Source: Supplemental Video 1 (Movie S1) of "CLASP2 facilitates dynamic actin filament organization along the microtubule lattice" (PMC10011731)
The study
The authors use purified proteins and TIRF microscopy, plus cultured vascular smooth muscle cells, to ask how the microtubule-associated protein CLASP2α relates to microtubules and actin filaments.

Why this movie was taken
It follows F-actin over time in a cell-free flow chamber. Taxol-stabilised bovine microtubules (Alexa 647) are attached to the coverslip; 100 nM human CLASP2α-GFP and 6.5 µM TRITC-phalloidin-stabilised chicken F-actin are flowed in during imaging, at 35°C. Left panel: F-actin channel alone, in a colour-coded intensity scale. Right panel: merge of F-actin (cyan), CLASP2α (green) and microtubules (red). Only F-actin is a time-lapse; the microtubules are one still image and CLASP2α is an average projection, so neither can show change. Clock in min:s, 00:00 to 29:57. The methods give 5 frames per second for the first 5 min, then one frame every 3 s, so playback time is probably not uniform. Scale bar 5 µm. No buffer-only control is shown here.

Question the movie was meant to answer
Does the F-actin signal change over time in the presence of CLASP2α and microtubules, and if so where, when and in what manner?

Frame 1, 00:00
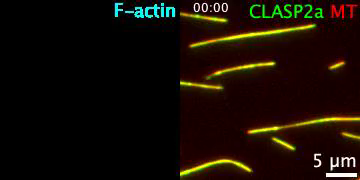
This is a three-part reconstituted system: microtubules fixed to glass, CLASP2α, and free actin filaments. In cells, CLASPs bind microtubules through TOG domains and nearby basic regions, stabilise them against catastrophe and promote rescue, and earlier work suggests that they can also contact actin. Here that regulation is set aside, because taxol holds the microtubules and phalloidin holds the actin filaments against disassembly. New F-actin signal should therefore mean that preformed filaments have arrived and been retained within the 100-200 nm or so that TIRF illuminates, rather than new polymerisation. The experiment asks whether microtubule-bound CLASP2α can capture them, since microtubules and F-actin are both negatively charged and would not be expected to associate readily on their own.

At time zero, no F-actin is detectable, either on the microtubules or on the glass between them. The filaments have probably not yet reached the surface, or none has stayed there long enough to register. The microtubules lie well separated, and CLASP2α coats them along their lengths, somewhat unevenly, with little on the bare glass. That gives many potential docking sites along the lattice, but the CLASP2α image is a time average, so it cannot show how much was bound at this moment.

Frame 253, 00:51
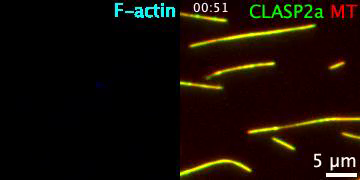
Through the first 51 s, the microtubules have not retained any detectable F-actin. The only hints of arrival are very faint patches over bare glass, at about 00:33-00:35 and again at 00:51, each in a different place. They are too weak to count as binding, and could be filaments drifting briefly through the TIRF field, or noise.

The delay probably reflects delivery more than chemistry. If 6.5 µM refers to actin subunits, filaments several micrometres long, at roughly 370 subunits per micrometre, would number only a few nanomolar, and such long polymers diffuse slowly. They must reach the surface and then probably make several CLASP2α contacts before they stay. CLASP2α may also still be loading onto the lattice, which its averaged image cannot reveal. The absence of early signal therefore doesn't argue against capture; it gives a nearly empty baseline, with little nonspecific sticking to the glass so far.

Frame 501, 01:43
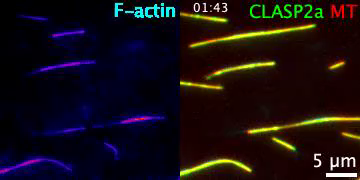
CLASP2α-coated microtubules have begun capturing actin filaments. The first lands on the long lower microtubule at 01:02, already about 6 µm long and then fixed in place, as expected for a preformed filament docking rather than growing. At 01:43 F-actin lies along six of the nine microtubules, while three remain bare.

Some landings look like two-point capture. On the long upper microtubule one spot appears at 01:32 and a second, about 5 µm away, at 01:38; by 01:41 a filament fills exactly the stretch between them. The bottom curved microtubule shows separate pieces at about 01:15 and a continuous filament by 01:18. A filament probably touches down at isolated CLASP2α contacts and its slack is then drawn onto the lattice, although separate fragments joined by a later filament could look similar. That actin follows even the curved lattice suggests many contacts.

Two filaments overhang: one trails faintly several micrometres beyond a microtubule end, and another hooks off a short microtubule, so attachment probably stops where the lattice ends. Filaments over the glass come and go. A rising haze accompanies binding, supporting delivery as the main cause of the delay. Occupied segments on the long lower microtubule brighten in place in steps, probably as further filaments join. Without a CLASP2α-free control, this movie alone cannot prove CLASP2α is the linker.

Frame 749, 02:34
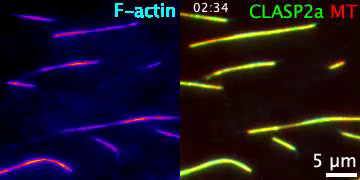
Actin capture has spread to every microtubule in view and is now thickening. The previously bare ones gain filaments in turn: one near the long lower microtubule by 02:00, another by 02:16 and the shortest by 02:25.

On the long upper microtubule, roughly 8 µm of new coverage appears at 02:13 within about a second, while the segment already occupied also brightens. A long filament probably docked with part of it overlapping the earlier one, the clearest sign yet of lateral bundling. Stepwise gains elsewhere, including closure of the gap on the long lower microtubule, also fit discrete arrivals.

The hooked filament gains signal along its short microtubule, but its loose end keeps swinging: the hook shows at 01:50 and 02:03-02:07, weakens, and is back at 02:32. That end probably lies beyond the microtubule tip, with no lattice to hold it. Other overhangs persist too. Coverage is still incomplete: one end of the upper microtubule stays bare for about 7 µm, and the retained actin does not visibly slide into it. The glass gains no stable filaments.

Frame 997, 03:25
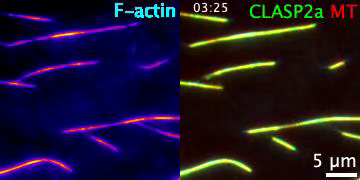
CLASP2α-coated microtubules are filling their last gaps, and the captured actin is beginning to link neighbouring microtubules. On the bare end of the long upper microtubule, a faint spot appears at 02:46 and stays put; by 02:52, within a second, a dim filament runs from it along most of the bare stretch, separated from the older actin by a short gap. It brightens in steps at about 03:09 and 03:19. A new filament was probably tethered first at one point and then drawn down, repeating the earlier two-point capture on this microtubule, rather than existing actin sliding or elongating. Occupied segments also brighten stepwise, supporting further lateral recruitment.

By 03:25, actin spans the small gap between the arched microtubule and its neighbour. From 03:18 another filament crosses about 3 µm of glass from the short microtubule at the field edge to the long lower one, and it stays. Actin from the other short microtubule reaches the same long one at about 03:00-03:09 and then weakens, while the long microtubule's actin near the contact stays brighter, perhaps because its free part zippered on. Such bridges fit overhanging filaments whose loose ends find a second CLASP2α-coated lattice. The shortest microtubule now carries actin overhanging both ends.

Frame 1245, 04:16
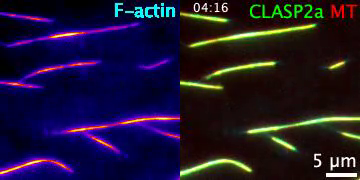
CLASP2α-coated microtubules are now nearly covered, so capture is shifting from filling bare lattice to thickening existing actin. The last gaps close: the short break on the long upper microtubule is continuous by 03:42, and actin reaches the end of the microtubule beside the curved one.

Thickening is local and stepwise. The free-end half of the long lower microtubule brightens between 03:42 and 03:50 and stays bright, and the short microtubule beneath it follows at 04:08-04:16. The surrounding haze does not rise in parallel, so these steps probably mark new filaments joining side by side. CLASP2α might crosslink actin to actin, or added filaments might find free lattice sites; the movie cannot separate these.

Actin from that short microtubule now spans the gap to the long one. Beyond the long microtubule's end, a faint overhang strengthens and fades, reaching 2-3 µm at 04:16, probably a tethered tail fluctuating through the TIRF field. The glass still retains no stable filaments.

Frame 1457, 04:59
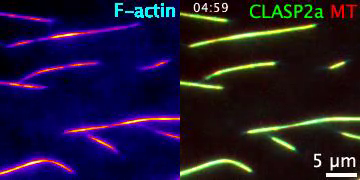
Actin capture has slowed to local reinforcement: with the CLASP2α-coated lattice almost fully occupied, signal along the microtubules rises only about 6% over these 43 s, against about 27% over the previous 51 s. Filaments now mostly join actin that is already there. The dim end of the long upper microtubule gains a brighter stretch a few micrometres long at 04:20, while the actin between it and the bright middle stays weaker. The one beside the arched microtubule steps up at about 04:33, and the shortest at about 04:35 and again by 04:59. These gains persist at separate sites without a matching rise in haze, which fits individual short filaments or fragments docking side by side.

The tail beyond the long lower microtubule keeps flickering: it fades around 04:23, is bright and bent at 04:32, shows again at 04:47-04:49, and is weak at 04:57-04:59. Its loose end is therefore probably still attached and swinging in and out of the TIRF field, rather than lost or folded back. That motion beside steady lattice-bound actin supports many contacts along the microtubule as the basis of retention. The bare glass still holds no stable filaments.

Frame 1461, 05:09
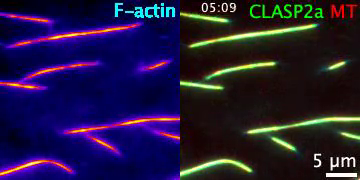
CLASP2α-coated microtubules carry markedly more actin signal than 10 s earlier, but not all of the jump can be read as binding. Along the long upper microtubule, the weak stretch near one end partly fills in and roughly the last 10 µm toward the other end brightens strongly. Actin also strengthens on the top microtubule, on the proximal half of the arched one, on its neighbour and on the shortest. The long lower and bottom curved microtubules do not gain, so a uniform increase in signal cannot explain the pattern, and side-by-side docking of more filaments is likely.

However, the haze over the bare glass jumps by about 40% across the whole field in the same 10 s, after barely changing for the previous half minute. The clock runs on without a missing interval, but this is exactly when acquisition slows from five frames per second to one every 3 s. Less bleaching between exposures, or altered illumination or focus, probably raises both haze and bundles, so this step is a poor measure of how fast filaments are joining.

A faint strand links the end of the top microtubule to the long upper one, about 2 µm away. It flickered from about 04:00 and is now clearer, so an overhanging filament has probably found a second lattice. Its weakness fits one or few filaments, perhaps held partly above the glass.

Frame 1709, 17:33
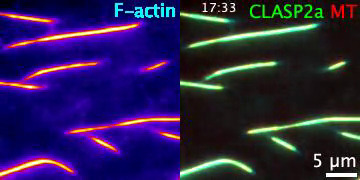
CLASP2α-coated microtubules keep accumulating actin, but the bundles are now approaching a plateau. The long upper microtubule gains most of its extra signal by about 09:21 and then changes little, while the arched one fills more gradually, including its dim far end. At about 12:45-13:20 nearly every microtubule brightens together with no matching change in haze, which probably reflects focus or illumination more than simultaneous docking. Slowing probably reflects fewer accessible binding sites: the haze over the glass is higher than at 05:09, so filaments have not obviously run out. Bleaching or a nearly saturated display could also hide further gains.

Not all lattice-bound actin is permanent. Actin near the tip of the microtubule beside the arched one strengthens from about 12:00 and drops abruptly at 16:00, as if a filament held there for about 4 min let go. Most other bundles persist for these 12 minutes, as expected if many weak contacts together give slow release. Dimmer stretches also persist; those on the two long microtubules coincide with weaker CLASP2α signal, which fits local binding capacity limiting capture and little redistribution along bundles.

Off the lattice, tails beyond microtubule ends flicker, and a strand running diagonally from near the top microtubule's end shows at 05:45, 08:21 and 16:21 and vanishes between. The strand joining the top two microtubules stays at similar strength, so some bridges last.

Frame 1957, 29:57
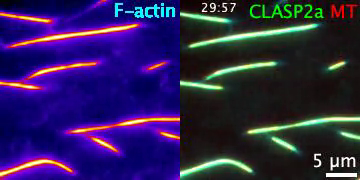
CLASP2α-coated microtubules now hold their actin near a plateau: over the last 12 minutes total lattice-bound signal rises only about 2%, and nothing visibly slides. Haze over the glass persists and even creeps up, so filaments still seem to be available. Accessible sites are probably mostly occupied, or docking balances release. About a third of the lattice signal sits near the top of the display range, so slow gains or exchange there could be hidden.

Local turnover continues beneath that plateau. The top microtubule's stretch at the field edge gains about a third, in steps near 24 and 26 min, and the weak stretch of the long upper microtubule strengthens near 19 and 24 min, probably as further filaments dock where room remains. The shortest microtubule instead dims by about a tenth, through bleaching or slow release.

Loosely held actin is the most changeable. The diagonal strand near the top microtubule's end returns along the same line at 19:09-19:33, 20:45, 25:33-25:45 and repeatedly from 26:57, so it is probably one tethered filament swinging in and out of the TIRF layer, perhaps anchored beyond the field. Bridges vary: the strand joining the top two microtubules and the link from a short microtubule to the long lower one last to the end, while the one from the field edge weakens after about 22 min.

Steady lattice actin beside swinging free ends supports many cooperating contacts as the source of retention. Overall, actin docked, thickened into bundles and nearly saturated along microtubules, although CLASP2α dependence still needs the missing control.

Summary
Taxol-stabilised microtubules coated with CLASP2α act as fixed tracks that capture preformed, phalloidin-stabilised actin filaments. F-actin is undetectable on them at 00:00. The first filament is retained at 01:02, and most microtubules carry some by 01:43. Every microtubule in view is occupied by about 02:25, and the last large gaps close by about 03:42.

Micrometre-long stretches appear within about a second and then stay, as expected for docking rather than polymerisation. Some landings start as isolated spots that a filament then joins, suggesting touch-down followed by zippering. Occupied segments also brighten stepwise, probably as more filaments join side by side. Overhanging filaments sometimes span to a neighbouring microtubule, from about 03:00.

Capture slows from 04:16 to 04:59 (about 6% more lattice signal, against 27% in the previous 51 s). Signal jumps at 05:09, but haze jumps about 40% as the frame rate changes, so part of that step is probably optical. Bundles then thicken to about 13 min, where a field-wide rise is again probably partly optical, and stay near a plateau through 29:57. Beneath it, some stretches still gain actin and at least one segment is released, at about 16:00. Stable lattice-bound actin beside swinging free ends suggests that many cooperating contacts hold each filament. The plateau could reflect filled sites or docking balanced by release, although bleaching or display saturation could hide later change.

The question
Yes: F-actin signal rises over time, almost entirely along microtubules. It is absent at 00:00, patchy at 01:43, nearly continuous at 04:16, thicker by 09:21 and sustained at 29:57. Binding is stepwise and piecemeal, then bundles thicken and level off. Haze over the glass rises too, but the filaments seen there are transient or extend from microtubules.

The movie answers where, when and in what manner clearly, at least qualitatively. It answers only partly whether CLASP2α causes this: there is no buffer-only control, and the CLASP2α image is a time average. In another reconstitution, phalloidin-stabilised F-actin and stabilised microtubules did not co-localise until a crosslinker was added [PMC12402178], which makes a linker likely here but does not identify it. Bundling is inferred from intensity, and the acquisition change near 5 min limits rate comparisons.

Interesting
1. Early-occupied segments often stay brightest, such as the middle of the long upper microtubule, and persistently weak stretches on the two long microtubules coincide with dimmer CLASP2α. Across micrometre-long stretches, actin brightness tracks CLASP2α signal moderately (rank correlation about 0.55), but it also tracks microtubule signal. Captured actin may recruit more, or CLASP2α density may set capacity. Moderate confidence in the pattern, low in the cause. Test: image CLASP2α live, calibrate against single-filament intensity, and ask whether CLASP2α bundles actin without microtubules.

2. Overhanging actin bridges neighbouring microtubules. Two bridges last to the end (top to long upper; a short microtubule to the long lower), while one from the field edge weakens after about 22 min and free tails only swing. Bridges also form and last in the study's second movie, made with dynamic actin. Loose ends that find a second lattice may couple the two networks. Moderate confidence. Test: sparse two-colour filaments, varied microtubule spacing, and freely mobile microtubules.

3. Actin levels off while haze persists, with local gains and losses continuing, suggesting limited sites with slow exchange. Moderate confidence in the plateau, low in the mechanism. Test: wash out free actin, add filaments of a second colour, titrate CLASP2α and measure bleaching.

